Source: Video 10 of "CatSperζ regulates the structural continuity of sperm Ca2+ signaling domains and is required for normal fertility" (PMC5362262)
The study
The authors made mice lacking the CatSperz gene and compared their sperm with heterozygous controls, examining the channel complex in the tail, calcium current, swimming, tail beating and fertility.

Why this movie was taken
It belongs to tests of how calcium entry relates to tail movement. Epididymal sperm were exposed to the calcium ionophore A23187 (20 µM, 10 min) to give a transient calcium pulse, washed, incubated in capacitating medium (HTF) for 30 min, tethered to a fibronectin-coated glass-bottom dish and filmed within the next 5 min at 37°C. A companion movie shows 5 min after the wash. Left panel (A): CatSperz+/- sperm; right panel (B): CatSperz-/- sperm. Transmitted-light greyscale, no fluorescent marker. Caption: video rate 100 fps (1/2 speed), 1 s movies. No clock is printed; a short dark bar at lower left of each panel has no stated length. Many file frames are duplicates.

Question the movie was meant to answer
How do the tails of sperm of each genotype bend and beat 30 min after a calcium pulse, along the midpiece and the principal piece?

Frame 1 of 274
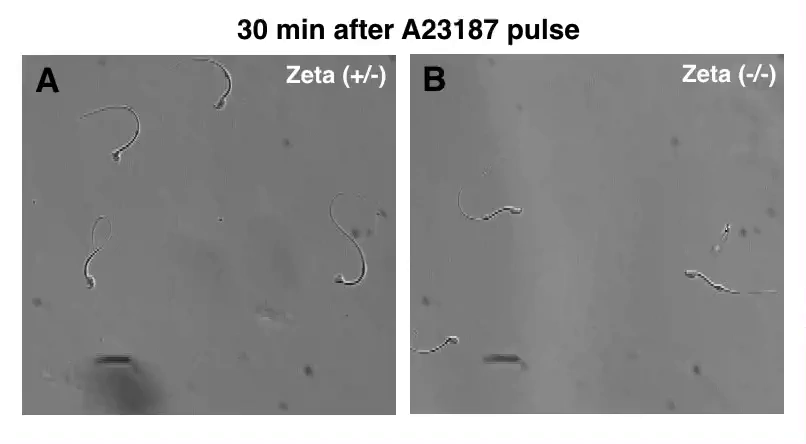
Mouse sperm are held to the dish near their heads, leaving the tails free to bend. Dynein motors slide the axonemal doublets throughout the tail; mitochondria wrap the midpiece, while the principal piece carries a fibrous sheath and, in its membrane, CatSper. In other work, capacitation raises internal pH and opens CatSper, and the calcium that enters drives the deep, asymmetric bends of hyperactivation. CatSperζ helps arrange the channel in continuous rows along the tail, and its loss reduces but does not abolish the current. A23187 carries calcium across the membrane without CatSper, so the experiment asks whether a past pulse, followed by capacitation, lets mutant tails bend like control tails.

At this instant, the heterozygous sperm hold large curves that begin close to the head: one tail hooks sharply through its proximal part before reversing into an S, and another crosses itself in a loop. The knockout tails are also curved, so their axonemes are not uniformly straight, but their bends look shallower, and one tail runs nearly straight distally. With so few cells caught at unknown phases of the beat, this difference may be only timing. A single frame cannot show whether the midpiece is flexing or rigid, or how fast waves travel.

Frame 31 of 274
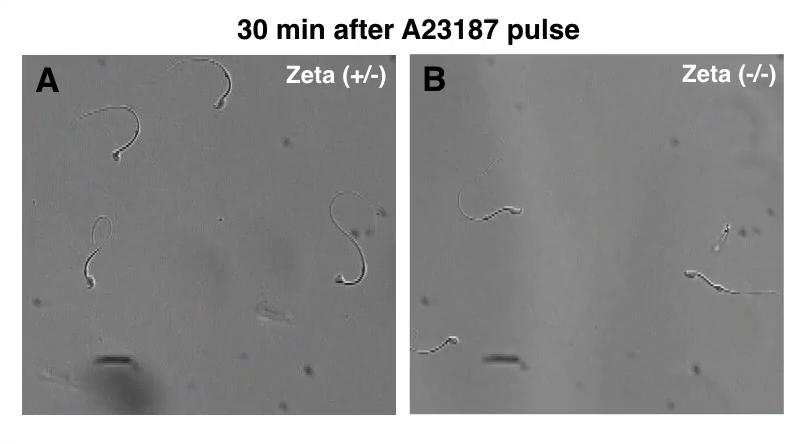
None of the sperm of either genotype visibly changes its tail shape or passes a bend along the tail. Because the file repeats many frames, this is probably one recorded instant shown again, so the stillness says nothing about whether dynein is active or the axonemes are arrested.

The thin distal tails are now better resolved, only because the compression has cleared, and this corrects my earlier reading that knockout bends were generally shallower. One knockout tail continues through a deep, C-shaped bend in its principal piece, while its midpiece holds only a gentle S. The mutant axoneme can therefore be strongly curved beyond the midpiece, where the fibrous sheath begins. The heterozygous S-shaped tail also arches over again near its tip, adding to the strong curve close to its head. The more useful comparison is now proximal: whether the knockout midpiece flexes or stays in this shape once the beat advances.

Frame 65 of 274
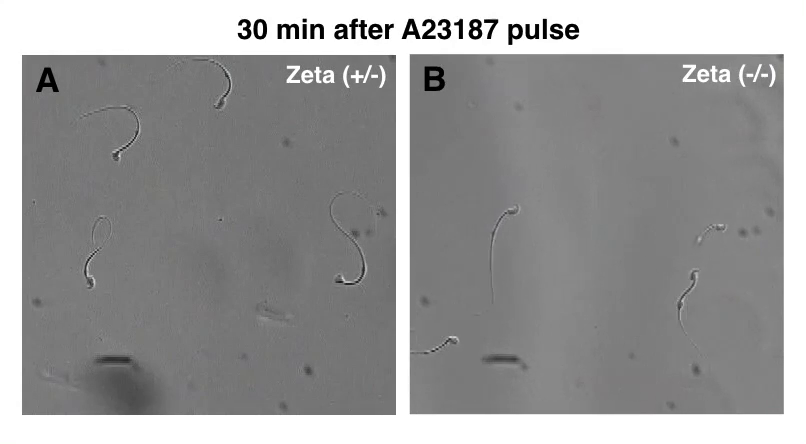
All four knockout sperm now move their tails, so dynein is still bending their axonemes after the pulse and capacitating medium. In the two longest, most of the bending is in the principal piece. The central tail straightens, curls into a hook, straightens and hooks again to the same side, at about 5 beats per second if this clip's sixty images cover the stated 1 s; its neighbour hooks about 12 times per second. Their midpieces swing through wide angles, but much of this is the cell pivoting about its tethered head. The midpiece itself flexes only modestly, turning by at most about 45° to either side as it changes between a shallow S, an arch and a nearly straight rod, so it is not locked. The neighbour's bump where its midpiece ends is probably a retained cytoplasmic droplet. The edge sperm keeps its midpiece almost fixed while its distal tail curls into a loop and opens again, so its principal piece beats beyond a nearly still base, although that base may be stuck to the dish.

Every heterozygous tail stays unchanged, even at its free tip. That panel is probably a held still while the knockout clip plays, rather than evidence of paralysed control sperm, so the genotypes cannot yet be compared.

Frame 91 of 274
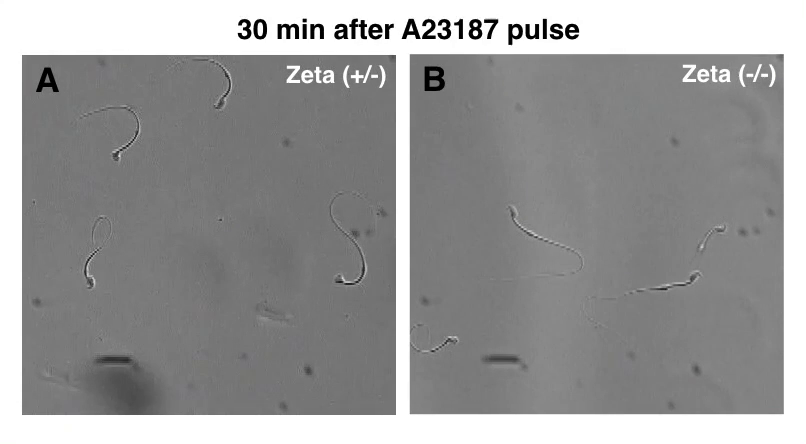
Knockout tails keep sending bends from base to tip, so dynein activity is being passed in sequence along axonemes that lack CatSperζ. In the central sperm, a curve just beyond the midpiece travels toward the tip and the tail straightens. Another curve to the same side then forms beyond the midpiece and moves outward as a tight hairpin. Deep bends repeated on one side, with only shallow counter-curves near the head, suggest an asymmetric beat, and the whole cell pivots step by step away from the hooked side, as a one-sided beat could make it do. Residual CatSper current or a lasting effect of the pulse could promote the asymmetry, but tethering could exaggerate it.

The neighbouring sperm arches its midpiece and straightens it about five times as each curve moves into the distal tail, and it pivots in the opposite sense, again away from its hooks. The midpiece therefore takes part in every beat, though its total turning still reaches only about 45° to one side. The edge sperm ends with its tail again curled into a loop beyond an almost unmoving base.

Heterozygous tails remain unchanged, still probably a held image, so there is no control beat to compare.

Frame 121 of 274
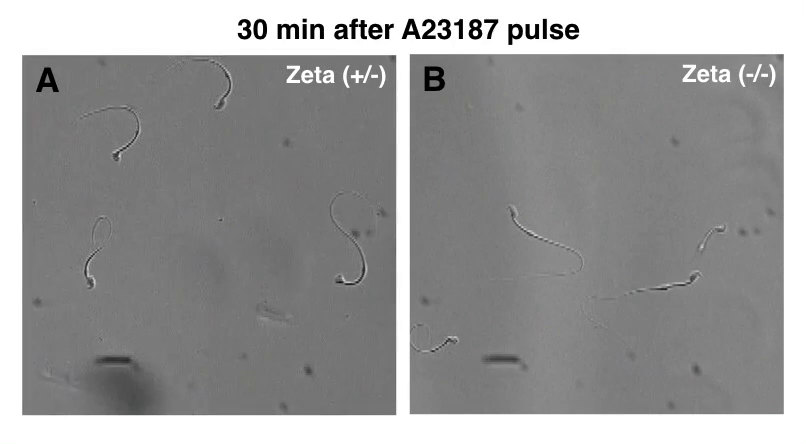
Neither genotype visibly changes its tail shape over this interval, and the knockout sperm, which were beating until now, all stop at the same moment. The central tail keeps its hairpin beyond the midpiece, its neighbour stays nearly straight proximally with a curved distal tail, and the edge sperm keeps its loop. Separate cells at different phases of their beat would hardly arrest together, and a real loss of dynein activity or ATP would more likely slow them one by one. The knockout clip has therefore probably ended on a held image, and the stillness says nothing about calcium or motor activity.

The heterozygous tails also remain fixed, so there is still no control beat. What stands is that the mutant axonemes can propagate deep principal-piece bends with modest midpiece flexing; whether control midpieces bend more is still open.

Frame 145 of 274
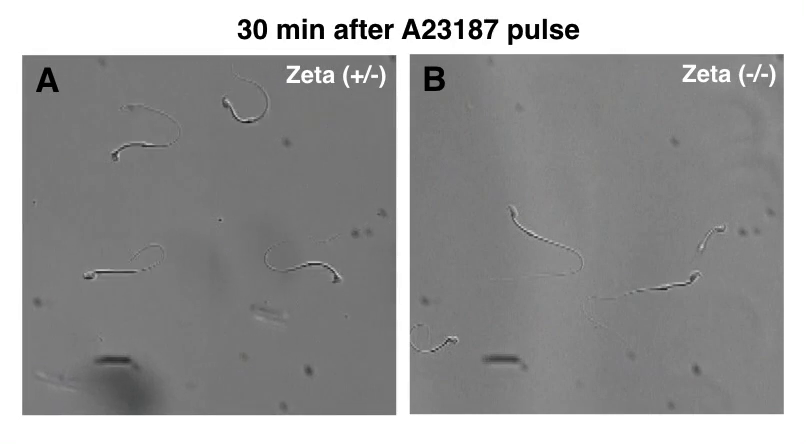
The heterozygous sperm are now beating, and their axonemes bend strongly within the midpiece itself, which confirms that their earlier stillness was a held image. In the lower sperm on the side away from the knockout panel, the midpiece repeatedly curls into a deep U close to the head, then lies almost straight while a hook occupies the distal tail, so each bend travels toward the tip. The sperm nearest the knockout panel flexes its proximal tail both ways, from a strong C to nearly straight to a sharp elbow. The uppermost cell and its neighbour do the same. In all four, the midpiece turns by about 70° or more to each side, where the two longest knockout tails reached at most about 45°.

These sperm beat about 5 to 8 times per second if their sixty images also cover 1 s, between the roughly 5 and 12 of the two longest knockout tails. The small knockout flexion is therefore not explained simply by slower beating. The loss of CatSperζ may leave the proximal tail less flexible despite the calcium pulse, through altered local calcium control or mechanics, but cell number and tethering limit the comparison. The knockout tails remain held.

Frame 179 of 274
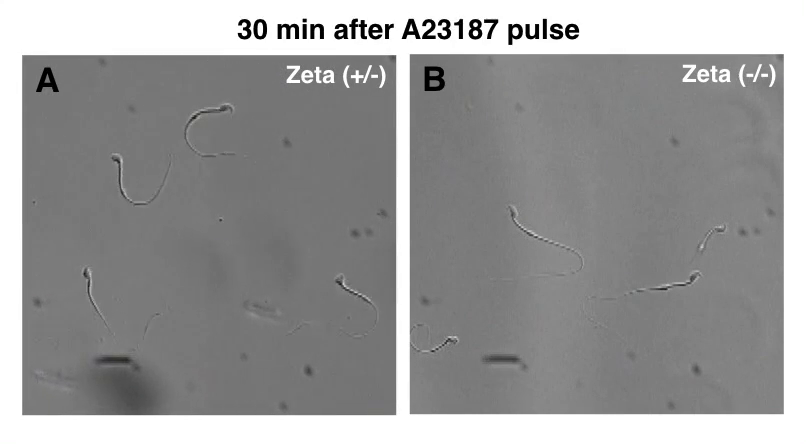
The heterozygous sperm keep repeating large bends that start in the midpiece and continue into the principal piece, so control axonemes incubated in capacitating medium sustain this beat rather than showing one isolated flexion. The lower sperm farthest from the knockout panel curls into a deep U, bends its midpiece the opposite way, and forms the U again on the original side, about eight times a second. The uppermost cell and its neighbour also reverse their midpiece curves on each beat.

All four tails pivot around their heads, each in one overall direction; the sperm nearest the knockout panel swings through more than a quarter turn, from one side to the other. Its midpiece bends more to one side than the other, and such unequal bends could produce this torque, as in hyperactivation, but a loose tether could exaggerate the swing. Some distal tails fade, probably through compression, so their bends cannot be followed.

The knockout tails remain held. Compared with their earlier movement, this strengthens the case for greater midpiece flexibility in controls, but does not separate altered calcium from altered mechanics.

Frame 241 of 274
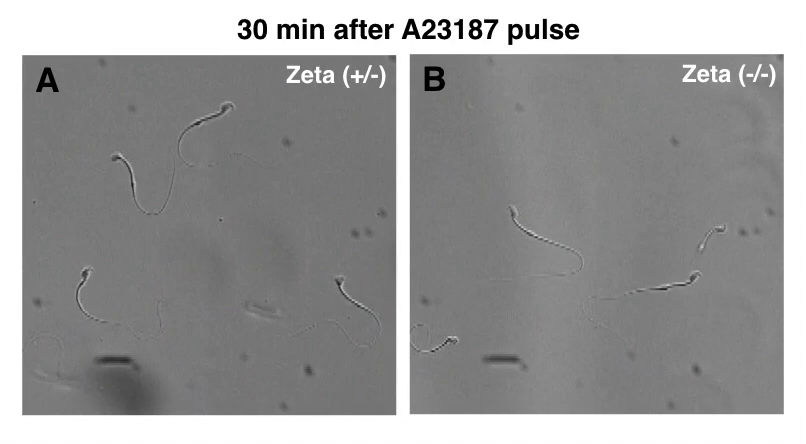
The heterozygous sperm complete one last small step of the beat, passing bends from the midpiece into the principal piece. In the two uppermost cells, the main curve shifts past the end of the midpiece while the midpiece of one straightens and that of the other reverses its curve, as expected if dynein activity switches sides at the base as the earlier bend travels outward. The lower sperm farthest from the knockout panel instead deepens a C in its midpiece, so the cells are at different beat phases.

All four then stop together, so the control clip has probably also ended on a held image. Their thin distal tails become clearer while that image is held, because compression clears.

Some control midpieces now hold shapes as gentle as the knockouts', so the difference lies in the range of flexion over the beat. Across the clips, the midpiece turned through roughly 55–65° in the two longest knockout sperm and 155–175° in the four controls. The few cells filmed suggest a midpiece in the mutant that flexes about a third as far while still passing deep bends distally; the cause remains unresolved.

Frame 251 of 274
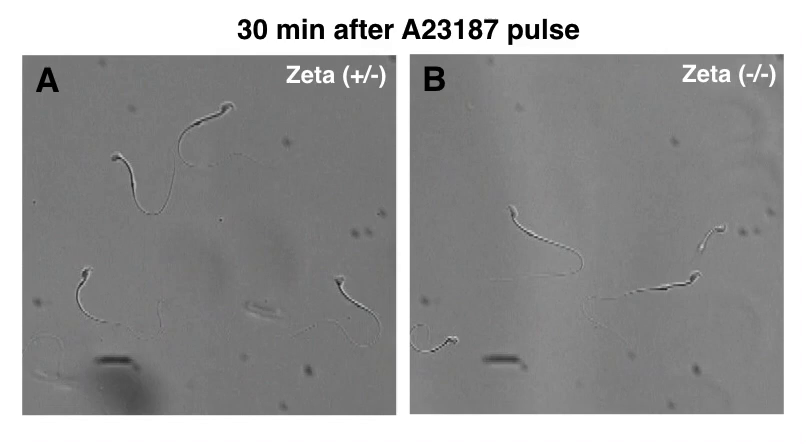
Neither genotype visibly changes its tail shape over this interval, and all the control sperm stay frozen at different phases of their beats. This supports a held image after the control clip ended rather than loss of dynein activity or ATP. The control cell nearest the knockout panel still carries a deep bend beyond its midpiece and an opposite bend nearer the tip, so its last recorded posture is that of a beating tail.

The smaller knockout flexion has more than one possible source: passive stiffness of the midpiece and weaker dynein-driven bending there would look alike. The comparison also cannot say what the pulse itself did, because this movie includes no sperm without ionophore. It shows only that, 30 min later, mutant axonemes still propagate deep principal-piece bends, while the few control sperm also bend strongly within the midpiece.

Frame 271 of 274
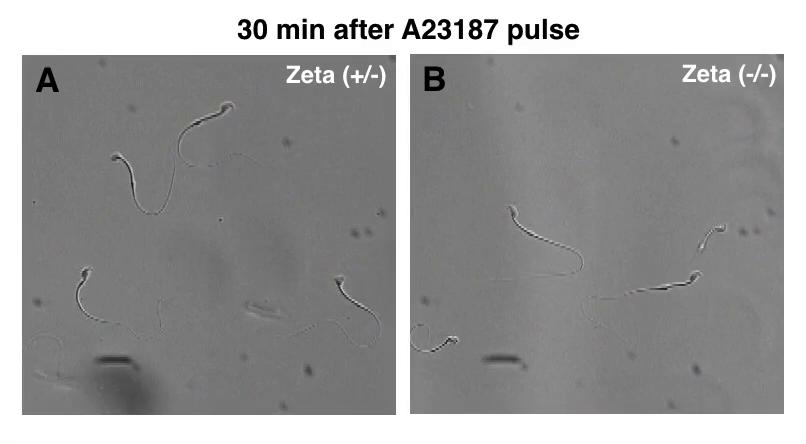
No sperm of either genotype changes its tail shape, which fits both clips resting on their last images, so this interval adds nothing about dynein activity or calcium.

Basic beating does not by itself show that calcium is still entering. In other work, A23187 stops mouse sperm, and they swim again and hyperactivate only after the ionophore is washed out and calcium falls; sperm without the pump PMCA4 stay motionless [PMC5024339]. The beating seen here in both genotypes therefore fits sperm that have cleared much of the load. In that work a pulse also made sperm lacking the whole CatSper channel hyperactivate, so the channel is not strictly needed for vigorous beating afterwards. The knockouts' smaller midpiece flexion could still reflect their reduced CatSper current, if deep midpiece bends need continuing entry, or a mechanical difference in the midpiece. No calcium was imaged here, so these cannot be separated.

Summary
Dynein motors slide axonemal doublets to bend the tail, and successive activation passes each bend from the head toward the tip. In other work, CatSper calcium entry in the principal piece makes these bends deeper and more asymmetric. Here sperm received an ionophore pulse 30 min before filming. The file shows two 1 s clips at half speed, each resting on held images, so the genotypes beat in turn. Each clip has sixty distinct images, about 17 ms apart if they cover the stated 1 s.

Knockout sperm beat in frames 31–90. Their midpieces flexed modestly, while deep C-shapes and hairpins travelled through the principal piece. Control sperm beat in frames 121–180. Their midpieces curled into deep U-shapes, straightened and reversed on each beat, and these bends continued distally. Both genotypes therefore had active dynein and propagated bends. The simultaneous stops reflect clip endings, not motor arrest.

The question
The movie answers it for a few cells. Thirty minutes after the pulse, control tails bend strongly within both midpiece and principal piece: the midpiece turns through about 155–175° over the beat in all four. The two longest knockout tails still propagate deep principal-piece bends, but their midpieces turn through only about 55–65°. A third, at the edge, beats distally beyond an almost unmoving base. The knockout midpiece is not locked, because it changes among a gentle S, an arch and a nearly straight rod. The two knockout tails beat at about 5 and 12 Hz and the controls at about 5–8 Hz, so slower beating does not explain the difference.

The companion movie 5 min after the wash shows sperm of both genotypes holding their tail shapes while the field drifts, so the beating here probably represents recovery from an ionophore arrest, as reported in other work [PMC5024339]. The comparison rests on about four cells per genotype, tethered differently and some cut off. Without untreated sperm here, it cannot show how the pulse changed the waveform. Calcium was not imaged.

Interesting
1. The central knockout sperm formed four successive deep bends on the same side (frames 43–90). Asymmetric beating may survive with reduced CatSper current, perhaps through residual or stored calcium. I am confident of the shape, unsure of the cause. Curvature tracing with calcium imaging, with and without ionophore or external calcium, would test this.

2. Both genotypes pivoted around their heads, each traced cell in one overall direction: about 130–140° in the two longest knockout sperm and 125–275° in controls within about 1 s. The two knockouts turned away from the side of their hooks. Mutants may thus generate substantial turning torque despite modest midpiece flexion. The swing is clear, but loose tethers could affect its size. Measuring head rotation at controlled attachment strength, and in free-swimming cells, would help.

3. One knockout sperm carries a bump at the end of its midpiece, probably a retained cytoplasmic droplet, and the short tail in view beside it ends in a similar swelling (frames 45–90). Droplets could restrict bending locally or mark incomplete maturation, independently of calcium. Confidence is low from two cells. Higher-resolution imaging, droplet counts by genotype, and curvature compared with and without droplets would test it.

